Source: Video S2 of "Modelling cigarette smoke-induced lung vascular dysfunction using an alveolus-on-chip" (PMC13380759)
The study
The authors embed primary human lung endothelial cells and pericytes in a fibrin-collagen hydrogel in a chip, let them self-assemble for about 6 days on a rocking platform, and test the resulting culture. The gel chamber lies between two medium channels, separated from each by a row of micropillars.

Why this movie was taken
It is a perfusion test of the endothelial-pericyte culture. The only signal is blue: fluorescent polystyrene beads, 2 µm in diameter. The cells are not visible in a colour of their own. Beads in PBS (200 µl) were put in the left channel and 50 µl PBS in the right, so hydrostatic pressure pushes from left to right. It is a single panel; the dark blocks at the left edge are probably the micropillars, but nothing is labelled. Recording was with a 10× objective; the methods give 5 min for bead recordings on an EVOS system, but no clock is printed and the real frame interval is not known. Many file frames are repeats. The caption gives a 100 µm scale bar. The text suggests unfixed networks for this video, while the methods describe fixation.

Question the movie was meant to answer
Where do the beads go after being added on one side, and how do they move or settle over time?

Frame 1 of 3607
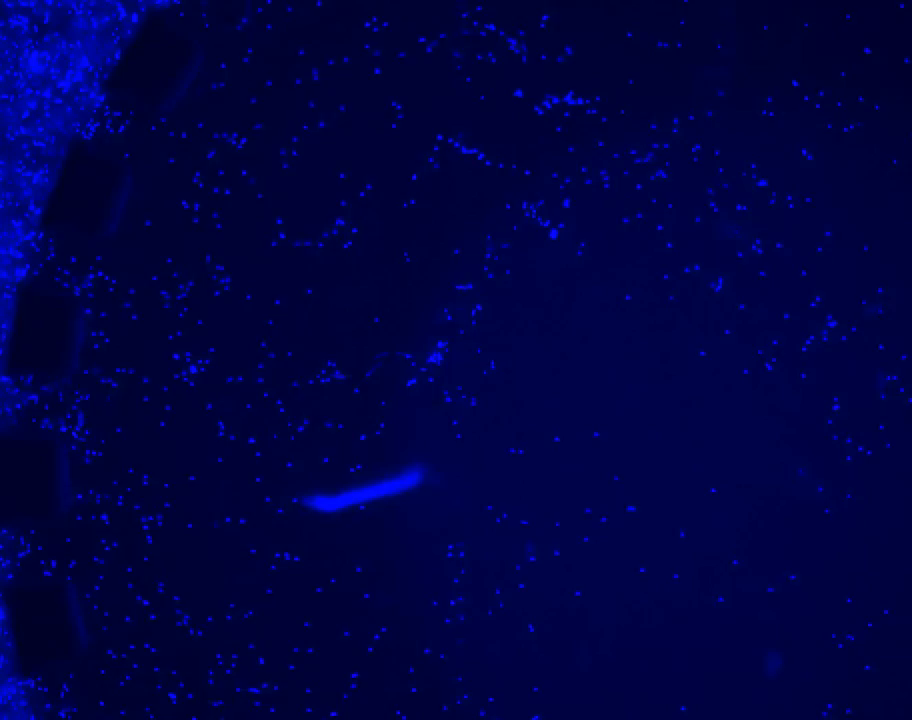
The endothelial-pericyte culture is already letting 2 µm beads past its pillar border as the movie opens. They are packed in the loaded channel, crowd the gaps between the dark blocks (probably micropillars), and lie scattered far into the gel chamber.

In fibrin-collagen gels, endothelial cells typically join into hollow tubes while pericytes settle on the outside and stabilise them. Where tubes open between pillars, the higher fluid level in the loaded channel should push PBS and beads through the lumens toward the other side. The pores of such gels are usually around a micrometre or smaller, so intact matrix should hold back most beads of this size, making them a test of open, connected passages rather than of molecular leak.

Deep in the chamber, some beads form short strings and curved rows around bead-poor areas, which fits beads held along vessel paths. With the cells unlabelled, gel cracks, the gel surface or beads settled on cell borders could give the same pattern. Many other beads are scattered singly, without a clear tubular outline. The thick, bright rod is far larger than a bead and is probably a fibre, not a filled vessel. One frame cannot separate flowing beads from stuck ones; displacement along shared paths would argue for perfusion.

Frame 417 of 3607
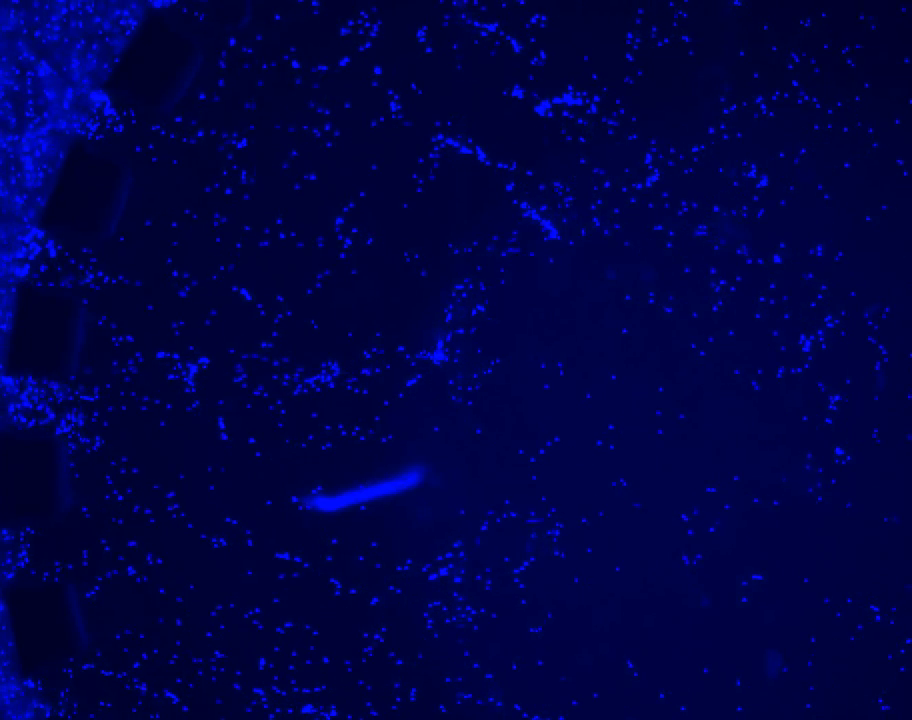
The culture is now clearly perfused: beads stream away from the loaded channel through a branched set of routes, and some lodge on the way. From one moment to the next, single beads pass between the pillars, spread along connected bands and go around rounded islands that they almost never enter. Slower beads advance about a tenth of a pillar's width in seven file frames, and faster ones in the mid-chamber about a quarter.

Routes this sharply bounded fit lumens that join between islands of gel. In Video S3 of the same study, moving monocytes keep to phalloidin-marked vessels around similar empty islands. Beads drifting over the open gel should cross the islands, so surface drift is now unlikely as the main path, although the walls themselves are unlabelled here.

Captured beads also accumulate, from about 1% to nearly 3% of the chamber area. They start many new sites and fill in the early strings, probably at narrow stretches, branch points or sticky walls. Beads also pile up in several pillar gaps, which could gradually clog them.

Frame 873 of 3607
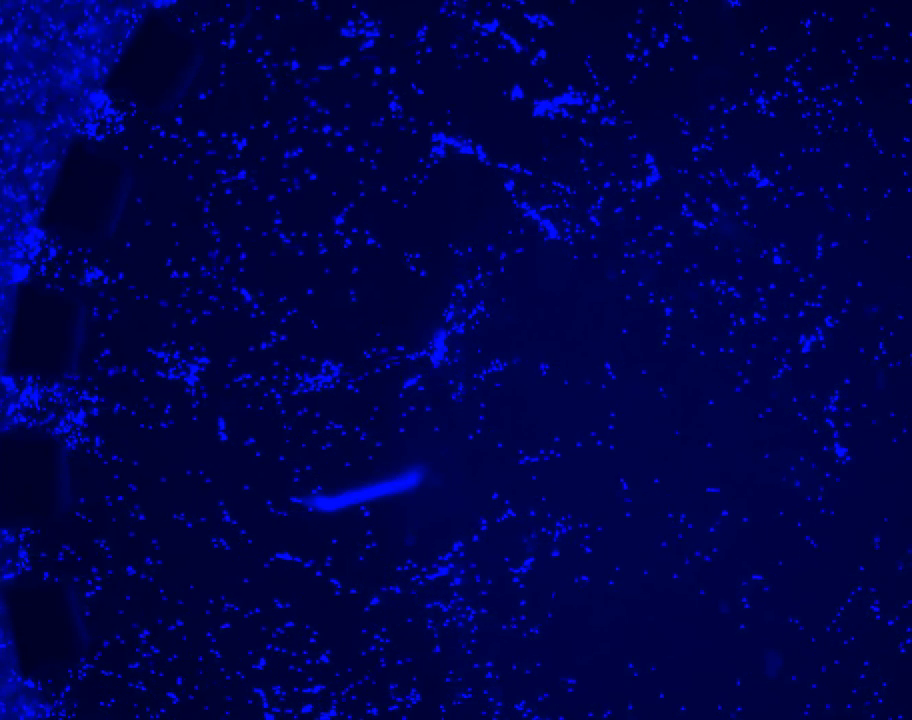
The culture keeps trapping beads where it trapped them before while others continue to flow past, so retention and passage run side by side. Held beads grow from about 3% to 5% of the chamber area, with no advancing front. Clusters nearest the pillars become denser, the mid-chamber strings thicken to several beads across, and a cluster farther toward the outlet side also grows. Two mid-chamber strings fill noticeably at the end facing the loaded channel, as expected if beads arrive from that side and stack behind lodged ones.

More than half of the new captures now join existing deposits, and almost none are released. Each caught bead probably narrows its passage and makes the next capture likelier, although sticky walls or settling in slow flow would do the same.

Packing in some pillar gaps tightens, yet moving beads remain about as common beyond them and still travel mainly away from the loaded channel. Inflow is therefore not blocked. The pillars and the rod stay put, so the gel itself is not shifting.

The islands between the routes remain nearly free of moving beads, which fits gel enclosed by vessels better than open surface drift.

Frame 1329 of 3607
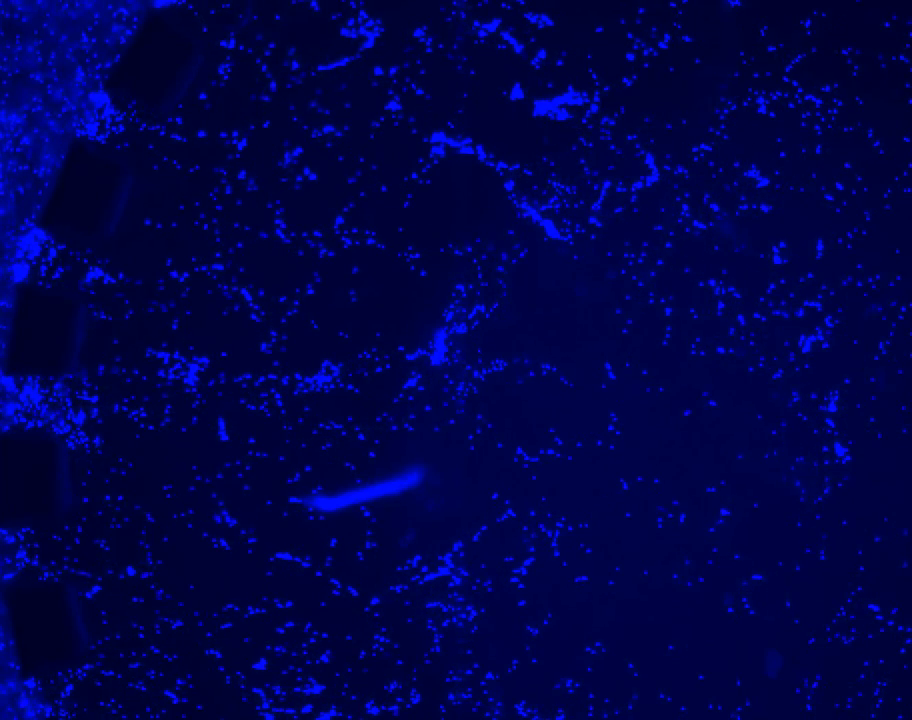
The culture is now opening new catching points as well as filling old ones. A small cluster forms partway in from the pillars and persists, and a compact, curved string takes shape beside an existing cluster farther along. A second short string shows up near the long mid-chamber ones by the end. Their narrow shapes suggest that beads lodge along confined passages or vessel walls, although aggregates arriving ready-made would look similar.

The older deposits hold their places and keep growing modestly, and hardly any held bead is lost, so captures seem largely irreversible under this pressure. Some settled beads line up in sparse, curved rows along the edges of the islands that moving beads avoid. That fits beads held in a branched endothelial network around gel, but without a cell label this remains an inference.

Pillar gaps stay packed, yet beads still stream beyond them and their overall movement is still away from the loaded channel. Clogging is at most partial, and the many parallel routes probably carry flow around blocked ones.

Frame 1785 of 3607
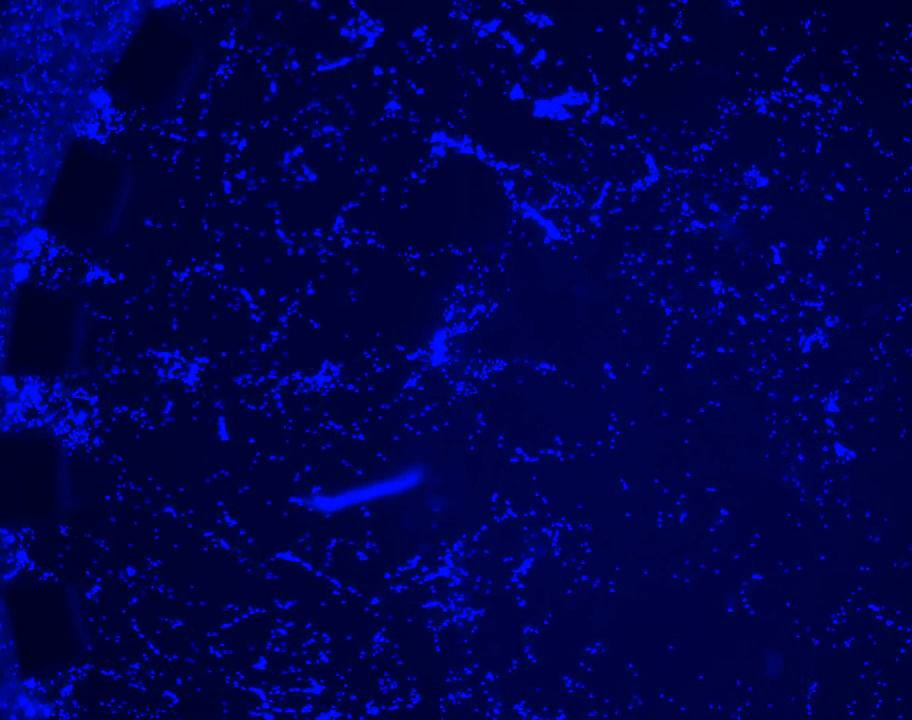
The culture keeps retaining beads, and most new captures now add to existing deposits instead of starting separate sites. Beyond the lower pillars, a dotted string running away from the loaded channel fills into a nearly continuous line, and a compact deposit forms deeper in, near an existing cluster. A cluster toward the outlet side also becomes a tighter, larger clump. Joined, narrow deposits fit beads lodging along the same confined passages, probably lumens.

Older mid-chamber deposits grow less than before, so those sites may be nearly full or capture fewer of the passing beads. A shortage of passing beads is less likely, since moving beads are about as numerous as before in the deposit-free stretches and still travel away from the loaded channel. Packing in the pillar gaps persists and probably adds local resistance without stopping the flow.

The gel directly behind several pillars stays sparse, while beads are denser beyond the gaps. This supports entry between pillars, and the rounded islands that moving beads keep avoiding favour enclosed routes over drift across the open gel surface.

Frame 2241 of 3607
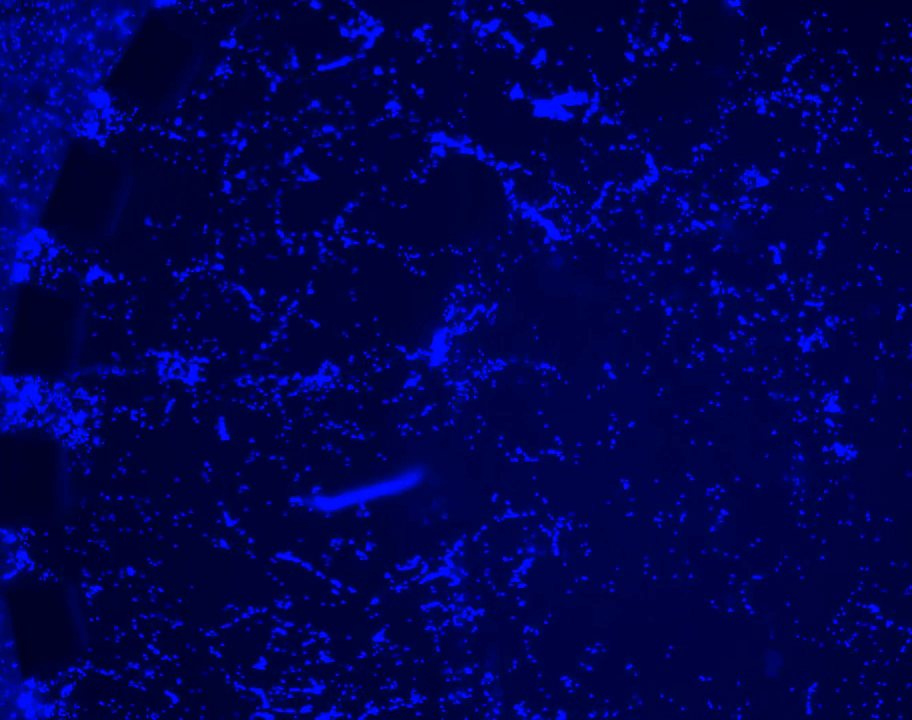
The culture now has a nearly continuous row of held beads joining a packed pillar gap to the first cluster beyond it. The row did not form suddenly: a few blurred beads have marked its line since early in the recording, and it has grown bead by bead toward the gap. It brightens in this interval, and the cluster it reaches becomes denser. Because these beads stay in place, they are deposits along one narrow path, probably a small lumen lying slightly out of focus, and not a burst of beads in transit.

Elsewhere, captures extend existing lines: a short string inside the chamber becomes more continuous, and sparse beads near a lower cluster join into an arc. The large mid-chamber deposits change little, and the outlet-side clumps gain beads. Almost no held beads are lost anywhere, so capture looks lasting throughout the chamber.

The signal in the loaded channel is about a sixth weaker than at the start, perhaps through settling, dilution or bleaching. Beads nevertheless keep streaming through the same routes, away from the loaded channel and around the same islands.

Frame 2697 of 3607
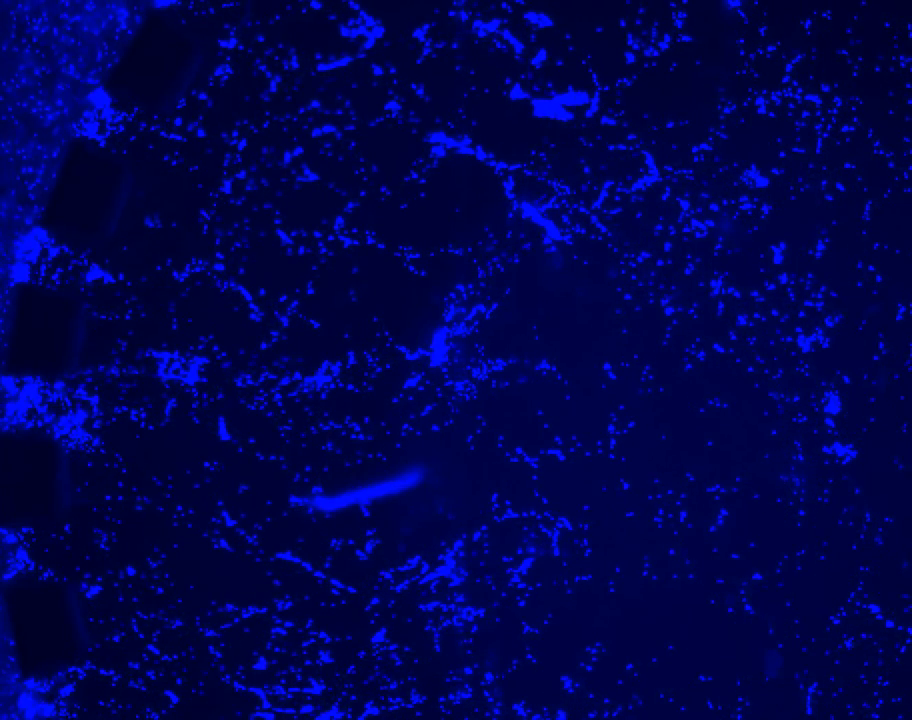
The culture goes on retaining beads slowly while flow continues. Most deposits hold their places and shapes, and most gains extend existing lines. A short string inside the chamber fills in, the arc near the lower deposits becomes more continuous, and the cluster along the linked entry route thickens slightly. The faint row between the packed gap and this cluster persists without filling into a thick plug.

The outlet-side clumps also gain beads, so capture is still reaching the far part of the chamber. Behind a pillar, a small group that began as a single bead near the start gains a few more. This sheltered zone is therefore not wholly closed, and faint curved traces of passing beads beside the group suggest a thin side path there.

Held beads rise from about 9.5% to 10.6% of the chamber area, roughly half the gain seen in the first interval. Moving beads are as common as before in deposit-free stretches and still travel away from the loaded channel. The slower gain therefore probably reflects catching sites that are filling up, more than a failing flow.

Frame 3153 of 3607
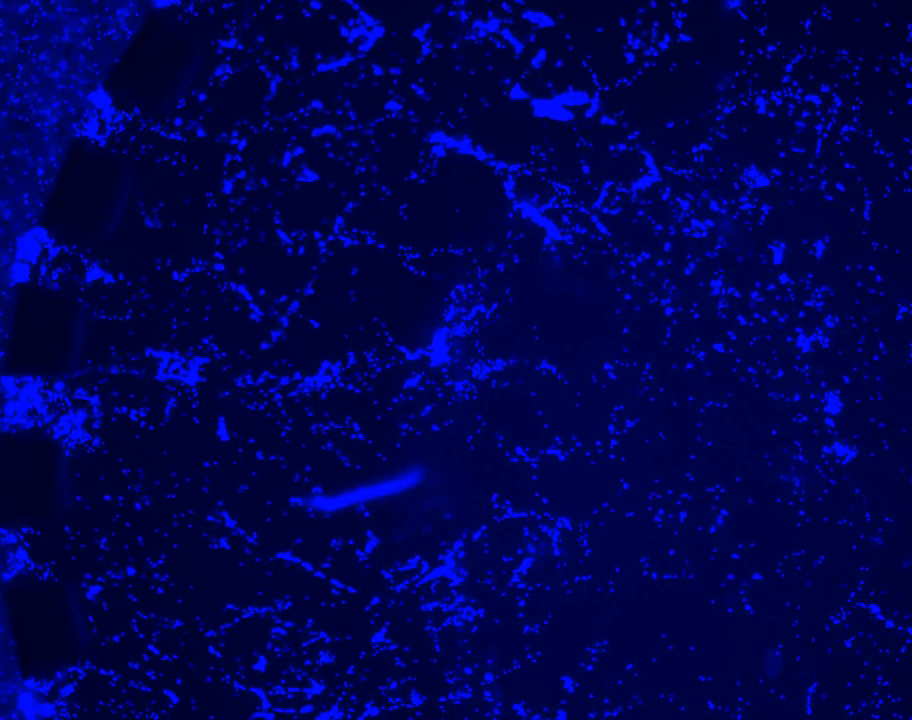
The culture is still catching beads slowly, mainly on deposits it already has, while others keep flowing by. Beyond the upper pillar gaps, two short strings that were both laid down earlier fill further, and they now nearly meet in a V. Two converging lines fit a vessel branch point, where flow often slows or divides, but beads held along the edges of neighbouring islands would look similar.

The large mid-chamber deposits and outlet-side clumps keep their shapes with small gains, and almost no held beads are released. The faint row from the packed gap to its first cluster also persists without thickening. The small group behind a pillar gains a short trail of beads on one side, so this thin path is still receiving some.

The loaded channel is about a fifth dimmer than at the start, which fits settling, a dwindling supply or bleaching. Any loss of supply has not reached the chamber in an obvious way: moving beads remain as numerous in the open stretches, and their shared movement is still away from the loaded channel, around the same islands.

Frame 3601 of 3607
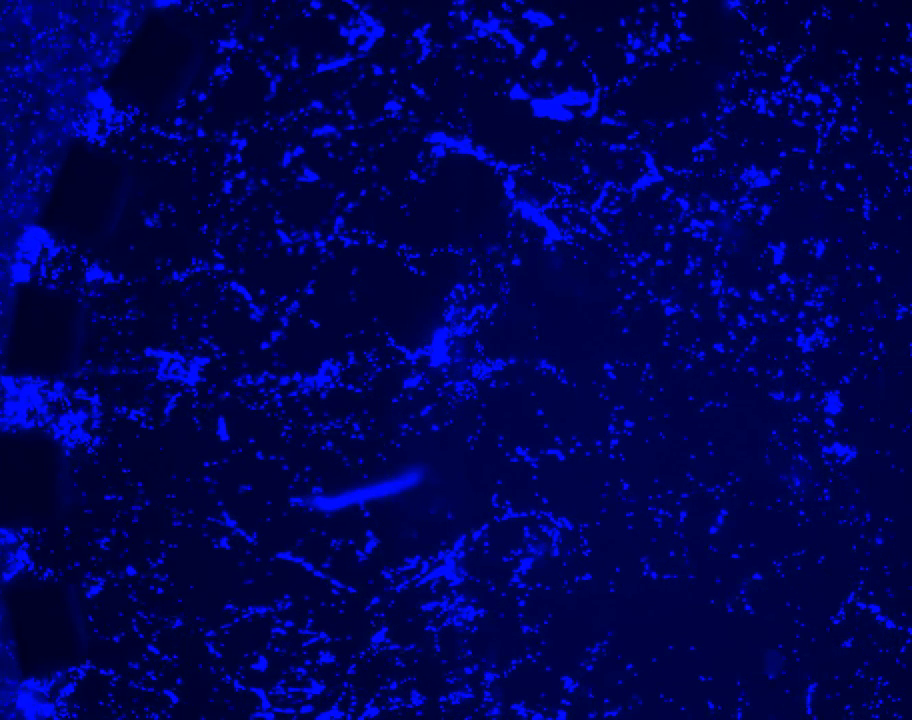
The culture ends the recording still perfused and still slowly retaining beads. The large mid-chamber deposits, the outlet-side clumps and the packing in the pillar gaps keep their places and shapes, while held beads rise from about 12% to nearly 13% of the chamber area. Most of that gain attaches to existing deposits; the arc near the lower deposits, for example, becomes slightly more continuous. The V, the faint row from the packed gap and the small group behind a pillar all persist.

Between them, single beads still stream away from the loaded channel through the same branched routes. In deposit-free stretches they are as numerous as at the start, including toward the outlet side, and their forward bias has not clearly weakened. The pressure difference has therefore not visibly run down, and packed gaps have not shut off the network as a whole.

Overall, directed movement along sharply bounded, branching routes around islands that stay empty is strong evidence for perfusion through a connected vessel network. Without labelled cells, it does not show that every route has an endothelial wall, and arrival in the outlet channel lies outside the view.

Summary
In fibrin-collagen gels, endothelial cells typically form tubes that pericytes stabilise. If those tubes open between the pillars, the higher fluid level in the loaded channel should drive 2 µm beads through them. No clock is printed, so times are frame numbers.

At frame 1, the culture already has beads beyond the pillars, scattered singly and in a few short strings. From then to the end, single beads stream away from the loaded channel along branching routes and around rounded islands that they almost never enter. Meanwhile the culture catches others and releases almost none. Held beads rise from about 1% of the chamber area at frame 1 to 5% by frame 873, 8% by frame 1785 and nearly 13% at the end. Pillar gaps pack, mid-chamber strings thicken at their original sites, and a row linking one packed gap to its first cluster builds up bead by bead from early on, nearly continuous by frames 1785-2241. Capture slows to about half its first rate, but the flow does not visibly weaken.

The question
The movie answers most of this. Beads pass the pillar border, move through the chamber away from the loaded channel and spread far toward the outlet side, although many were already there at frame 1, so their first entry is not shown. Slower beads advance about a tenth of a pillar's width in seven file frames, faster ones about a quarter. Many are then held in pillar gaps and at fixed, often line-shaped sites (compare frames 1, 873 and 1785), while others keep passing to the end.

Routes with sharp edges around empty islands fit connected lumens much better than drift over the open gel. In Video S3 of the same study, moving monocytes keep to phalloidin-marked vessels around similar islands. Still, the walls are unlabelled here, real speed is unknown because the frame interval is unknown, and arrival in the outlet channel is not shown.

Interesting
1. Early bead sites predict later deposits. Several mid-chamber strings at frame 1 become the thick deposits of frame 3601, and late in the movie about three quarters of new captures attach to older ones, roughly twice what chance placement would give. These may be narrow, branching or sticky vessel segments. Persistence is clear; the cause is uncertain. Test: stain endothelium (CD31) and pericytes, then map deposits in confocal stacks, with coated beads to test adhesion.

2. Moving beads draw the network. About a fifth of the chamber is almost never entered, and the same islands stay empty in both halves of the movie, probably gel enclosed by vessel loops. Confidence is high for fixed, branching routes and moderate for endothelial walls. Test: fill lumens with labelled dextran before adding beads, and run cell-free gels to exclude cracks or grooves.

3. Retention does not stop the flow. Held beads increase more than tenfold, gaps pack and the loaded channel dims by about a fifth, yet moving beads stay as numerous in open stretches and keep their direction. Parallel routes may bypass clogged ones, while slower capture may mean that sticking sites fill up; both are guesses. Test: hold pressure constant, measure outflow, compare bead sizes and doses, and track beads at a known frame rate.

